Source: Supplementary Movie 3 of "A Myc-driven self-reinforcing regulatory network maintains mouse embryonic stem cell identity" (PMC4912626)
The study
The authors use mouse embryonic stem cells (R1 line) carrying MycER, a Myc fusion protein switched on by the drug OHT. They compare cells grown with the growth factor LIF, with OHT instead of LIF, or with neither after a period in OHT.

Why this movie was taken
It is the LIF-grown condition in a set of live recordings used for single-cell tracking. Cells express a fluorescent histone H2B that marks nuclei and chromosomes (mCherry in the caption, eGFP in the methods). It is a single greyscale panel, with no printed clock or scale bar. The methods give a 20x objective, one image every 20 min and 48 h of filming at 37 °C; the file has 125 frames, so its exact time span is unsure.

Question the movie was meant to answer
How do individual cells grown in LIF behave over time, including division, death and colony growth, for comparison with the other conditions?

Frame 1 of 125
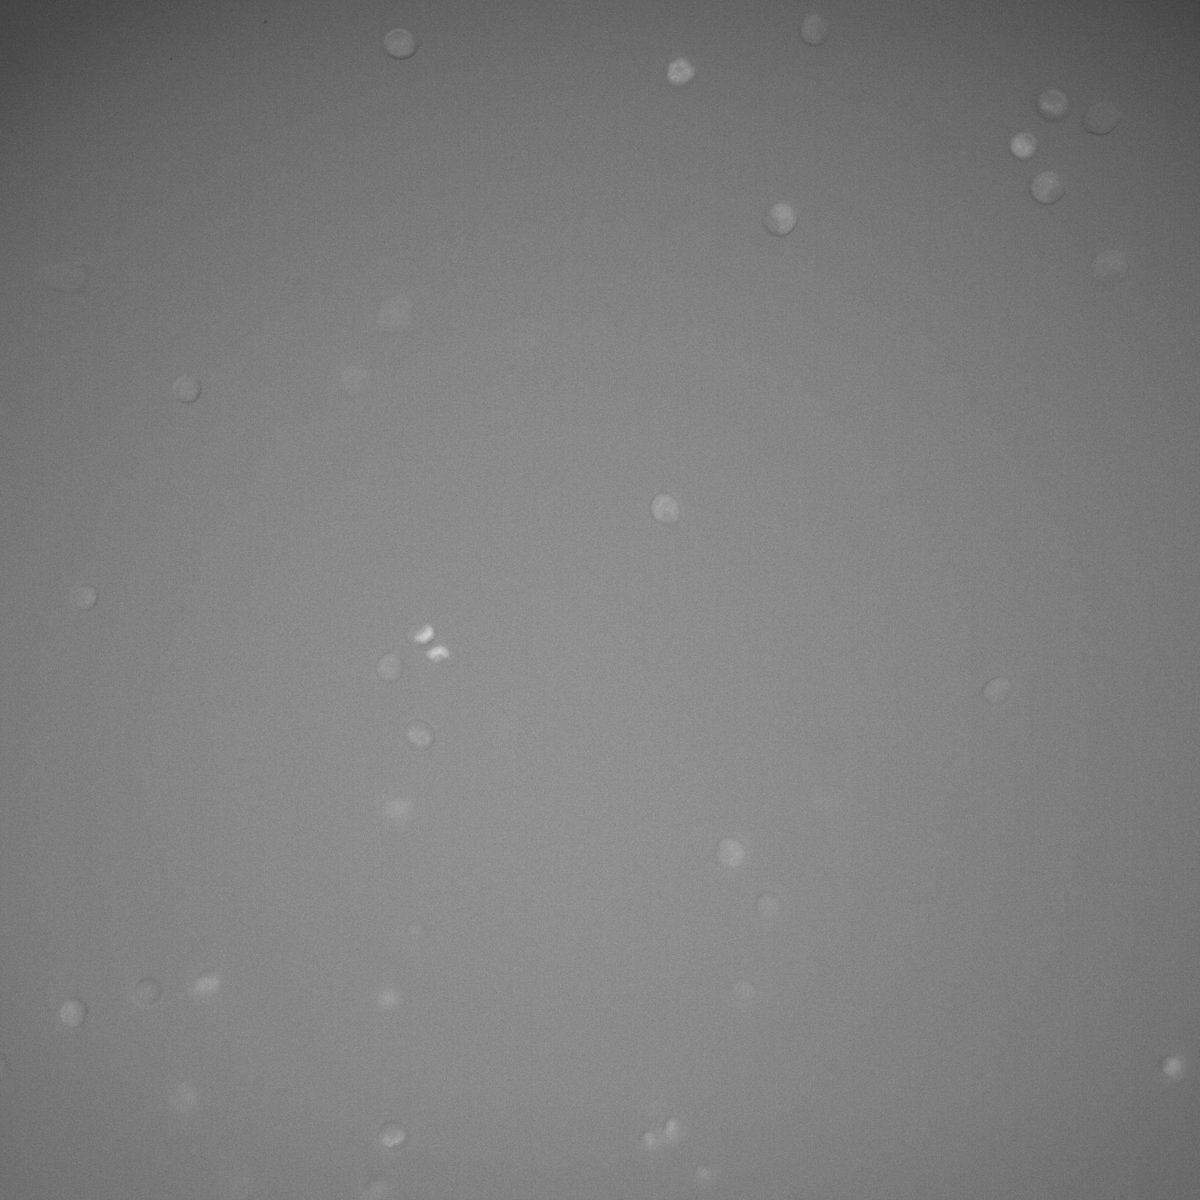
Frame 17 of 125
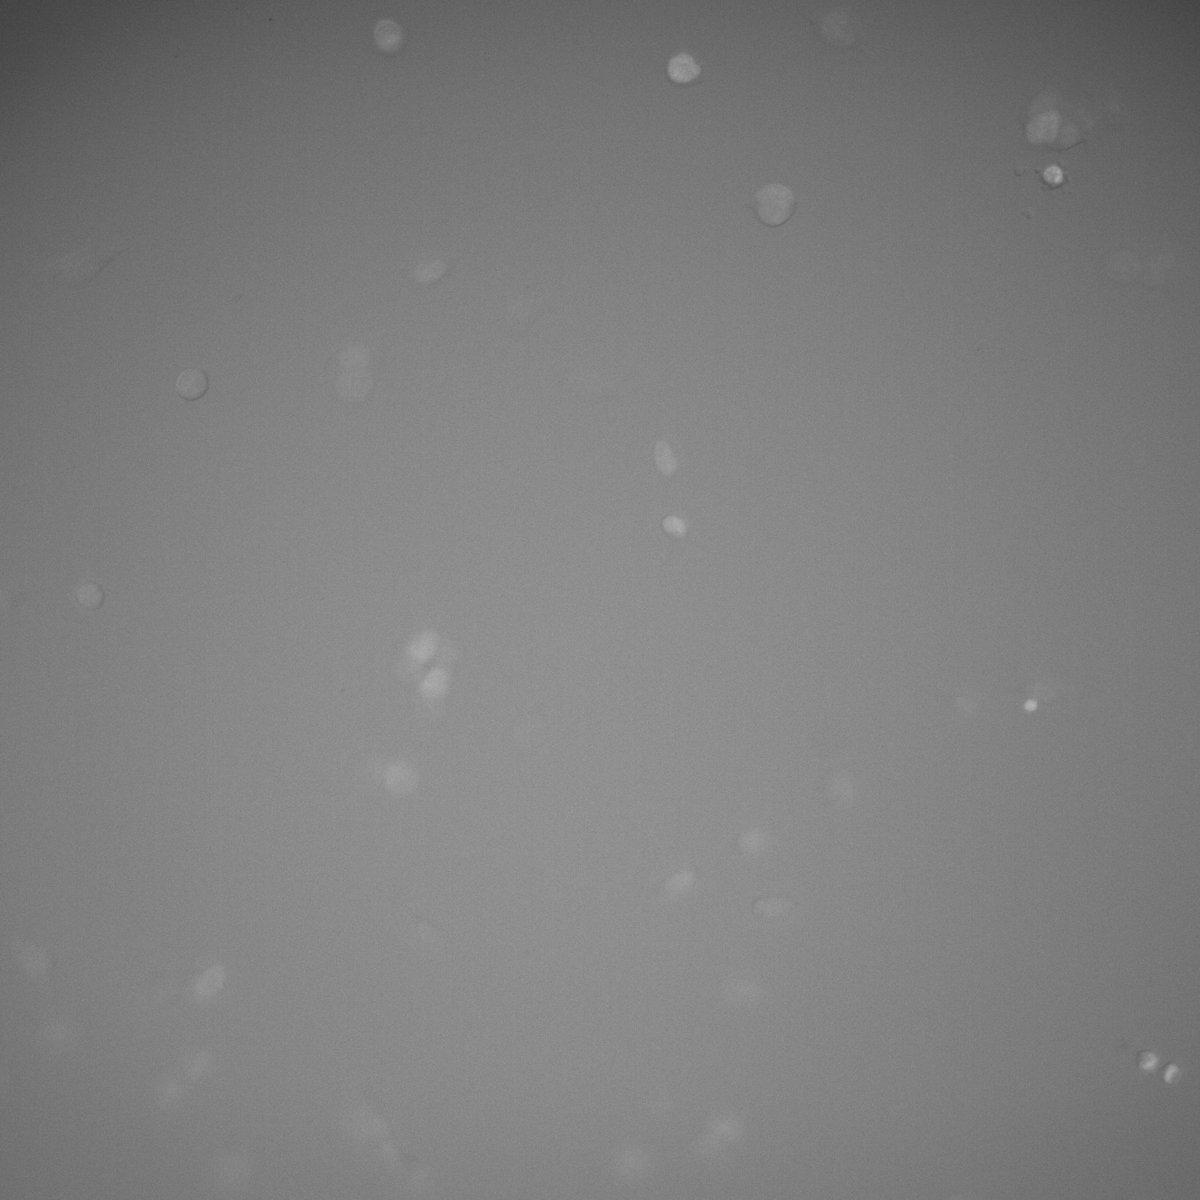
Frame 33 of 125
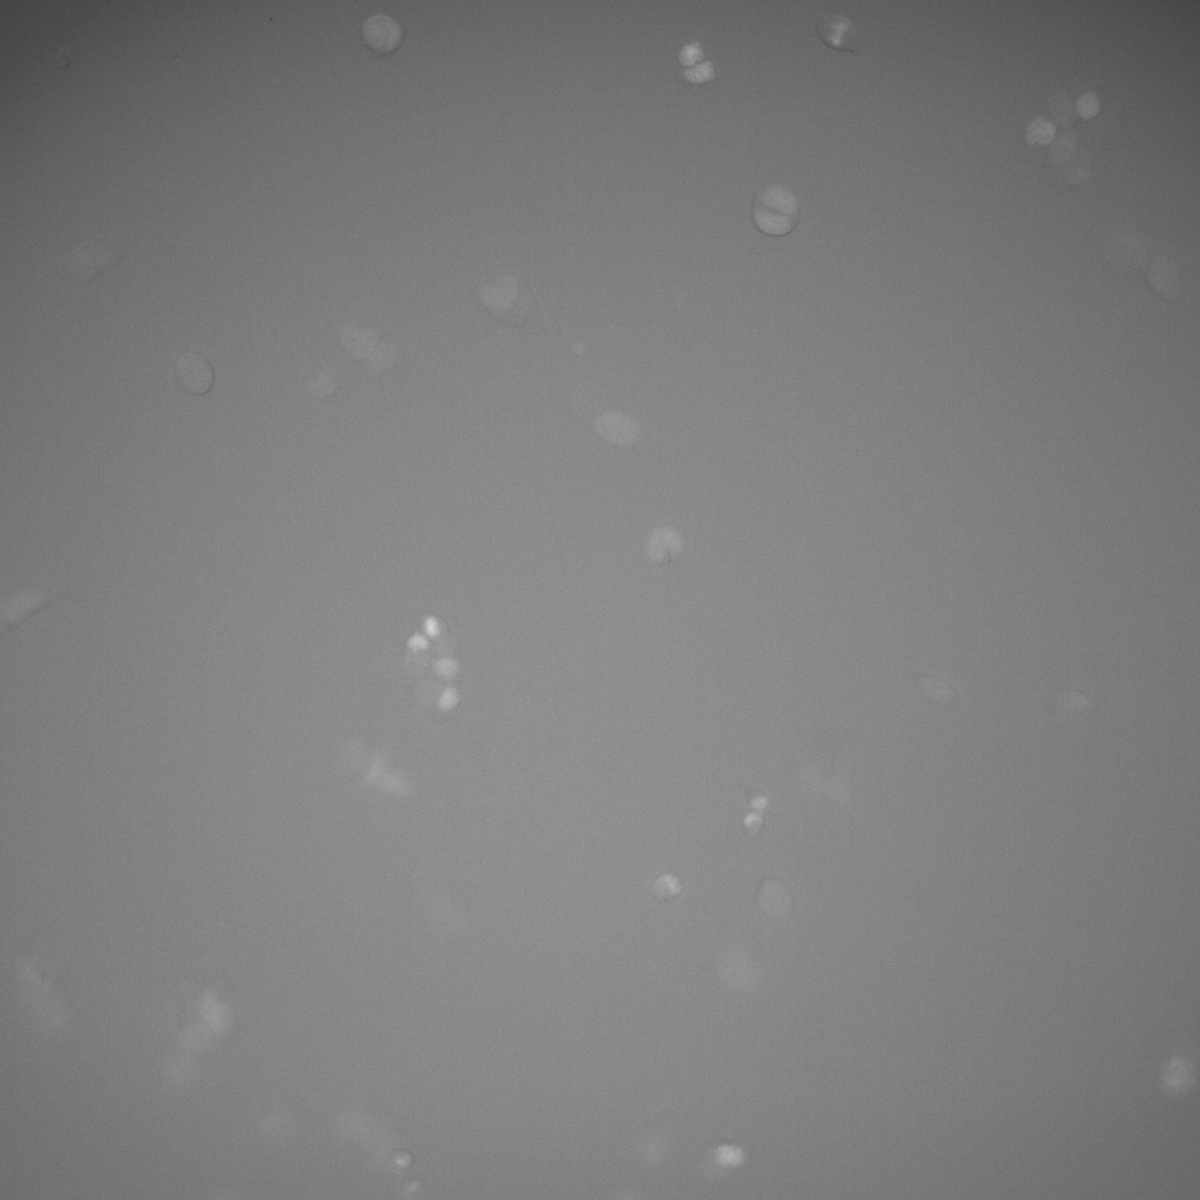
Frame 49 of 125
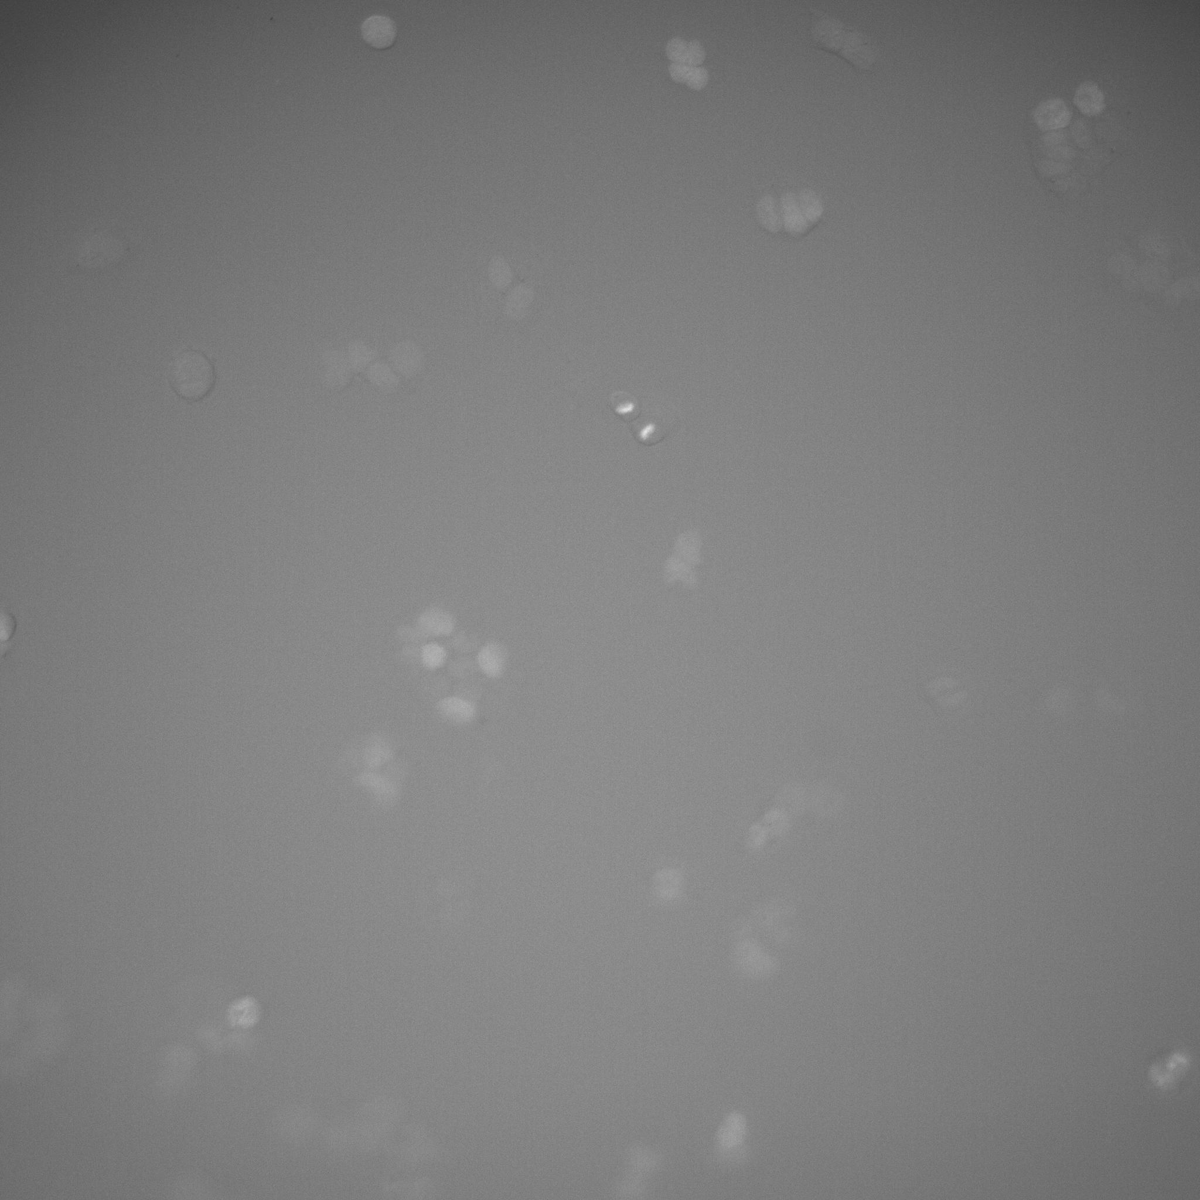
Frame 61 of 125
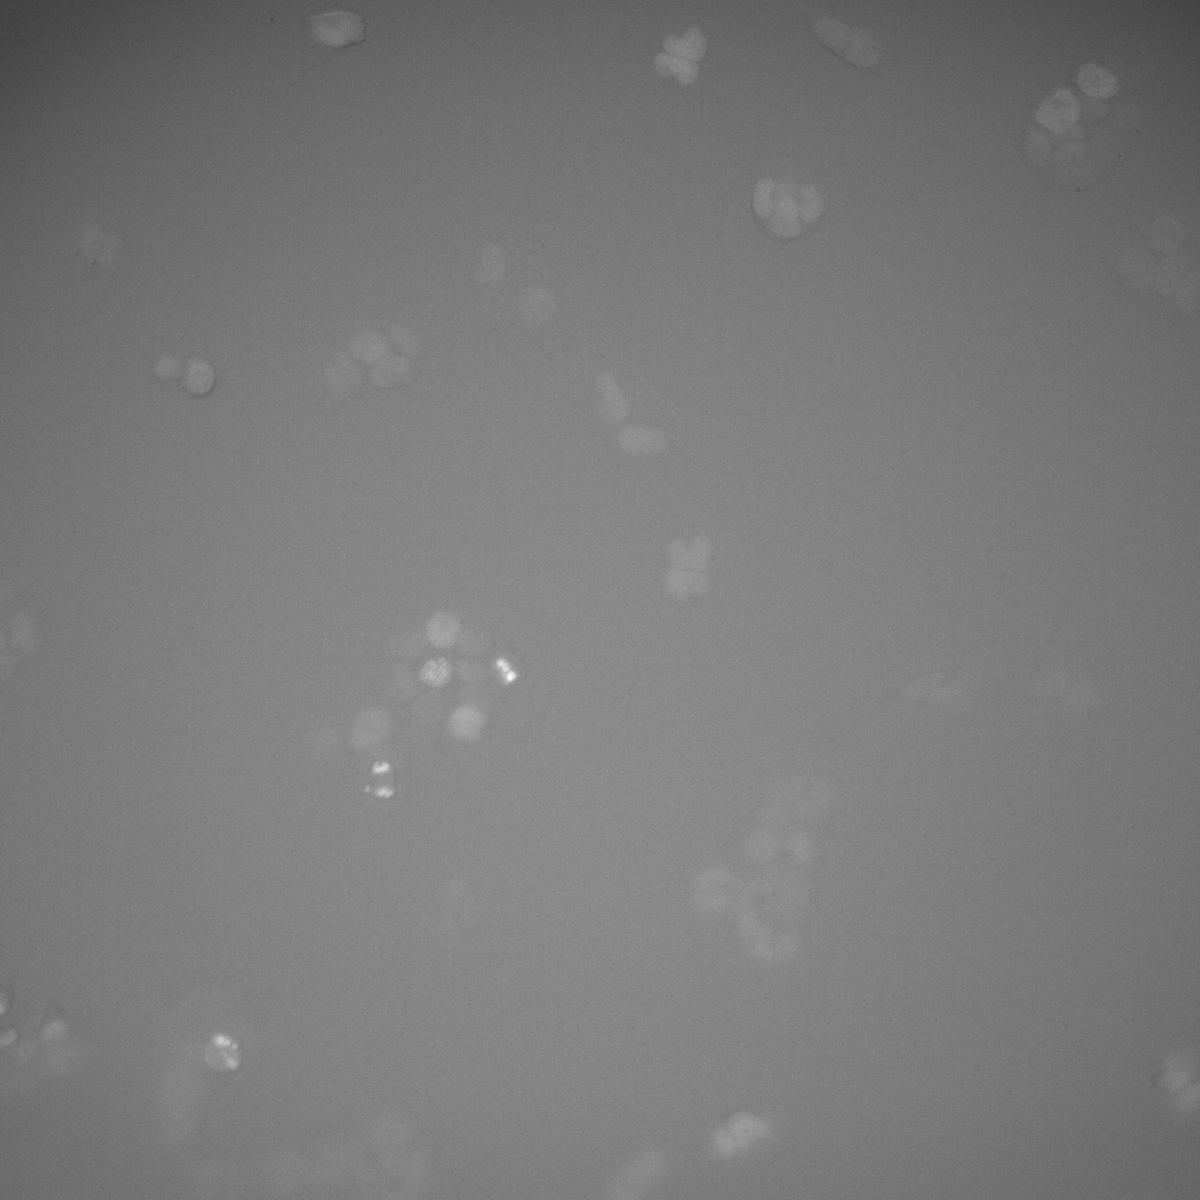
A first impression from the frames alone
Two touching lineages keep a stable phase difference and do not entrain. Seen and from the notes: bright cells divide near frames 1, 32-33, 63-64, 92-98 and from 120. Dim neighbours divide near 8, 41-44, about 75 and about 107-113. The lag stays at roughly 7-15 frames, although the cells intermix in one colony for the whole film. Inference: shared medium, contact and crowding do not pull the lineages into step, so inherited state dominates timing. Synchrony of ES relatives is known. The unusual feature is an internal control in one colony, lasting about four cycles.

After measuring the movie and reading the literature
Stem-cell families in one colony rarely keep step
In two small groups of stem cells, the gap between the divisions of touching families shifted clearly in three of four founder comparisons instead of staying fixed, but whether contact or inheritance sets the pace was not tested.

The tests that would show why families differ (separated against touching founders, many mixed colonies, fully traced cells) could not be run here, so cause is untested.

What is seen: left of centre, bright and dim nuclei build one colony and divide in separate waves. Plates and separating daughters are visible frame by frame, and a condensed-chromatin detector finds the same bright waves.

'Two lineages with a stable delay' does not hold. Traced back, the colony has at least four founders. Bright A is dividing at frame 1. Dim B divides at 9. Dim C splits at about 2, one daughter joining A and one joining a lower founder, D. D is fairly bright, and its last round was merged with A's in the original note.

A's generations average frames 1, 32.5, 63.75 and 94.0; D's 26, 62 and 96.75; the dim families' about 41.75 and 77.1, then a broad wave at 105-118. C goes from 1 to 8.5 frames behind A. D goes from 6.5 ahead to 1.75 ahead to 2.75 behind. In a touching pair in Movie 1, the lag goes from 8 to 16.5. So 3 of 4 single-founder comparisons shift clearly. The fourth, B, moves only from 8 to 10, which fits a stable lag, and D's lead over the dim families stays near 15 frames. Both are expected if cycle lengths are similar, but they mean drift is not universal.

Does this rule out entrainment? Only strong locking, and only weakly. D lay beside A's cells rather than among them until about frames 60-65, so one step of its drift happened in contact. Unequal rhythms can also drift under weak coupling. C's daughters, living in different groups, both score frame 41, which hints at inherited timing, but that is one pair with one inferred identity. Recovery from plating or position may explain the slow families. Brightness is unlikely: bright is faster in Movie 3 and slower in Movie 1.

The source paper tracks one founder per tree (Supplementary Figs 1b and 8a). The nearest paper, PMC6541595, already reports correlated ES relatives and different mean cycle values between colonies. PMC9417417 links this correlation to FGF/MEK and allows a paracrine route. What is left as new is two side-by-side examples of unrelated families in contact: suggestive, small and ordinary in kind.

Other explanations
1. Stable lag for all families: against, 3 of 4 single-founder comparisons; for, B (+8, +10) and D-dim (15.75, 15.1). About 10% as a general statement.
2. Entrainment or convergence: D and A look converged at 61-64, then D falls behind (n=1, one step in contact). Strong coupling about 7%; weak coupling untested.
3. Position or recovery from plating sets cycle length: C's first cycle (39) is longer than the pooled dim gap after it (35.4), and the fast family is central. Not tested. About 35%.
4. Brightness (reporter dose) sets speed: bright is faster in Movie 3, slower in Movie 1 (n=2). About 5%.
5. Artefact: plates and splits are seen over successive frames, and frame-to-frame change is smooth. Under 3%; scoring error of 1-2 frames could explain B but not C, D or the Movie 1 pair.

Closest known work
Nearest: PMC6541595 (opened): tracked mouse ES colonies; strong sister, weaker cousin and mother-daughter correlation; different single-lineage colonies have different mean cycle values. Same: family-specific cycle length. Left as new: seeing such families side by side in one colony, in two examples.
PMC7018508 (opened): correlations to second cousins, also in mouse ES trees. Against our reading: its neuroblastoma data show no strong founder effect. No mixed-founder test seen.
PMC9417417 (opened): ES sister and cousin correlations are lost on FGF receptor or MEK block; inherited and paracrine routes considered. Its suggestion of paracrine coordination goes against a purely intrinsic reading; our data do not decide.
PMC13473582 (opened): single-founder stromal colonies are more synchronous than a non-interacting model; also against, in another cell type.

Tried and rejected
Two-lineage model: rejected by tracing founders to frame 1. Stable lag with A: rejected for C, D and the Movie 1 pair, not for B. Bright always faster: rejected. Automatic counting in isolated colonies as a founder baseline: the detector saw bright waves but missed most dim divisions, so there is no baseline. Duplicate-film check: whole-frame correlations of 0.94-0.95 mostly reflect shared illumination; Movies 1, 2 and 4 show different cells; Movie 5 not viewed. Second Movie 1 colony left out as ambiguous. Searches: checks.

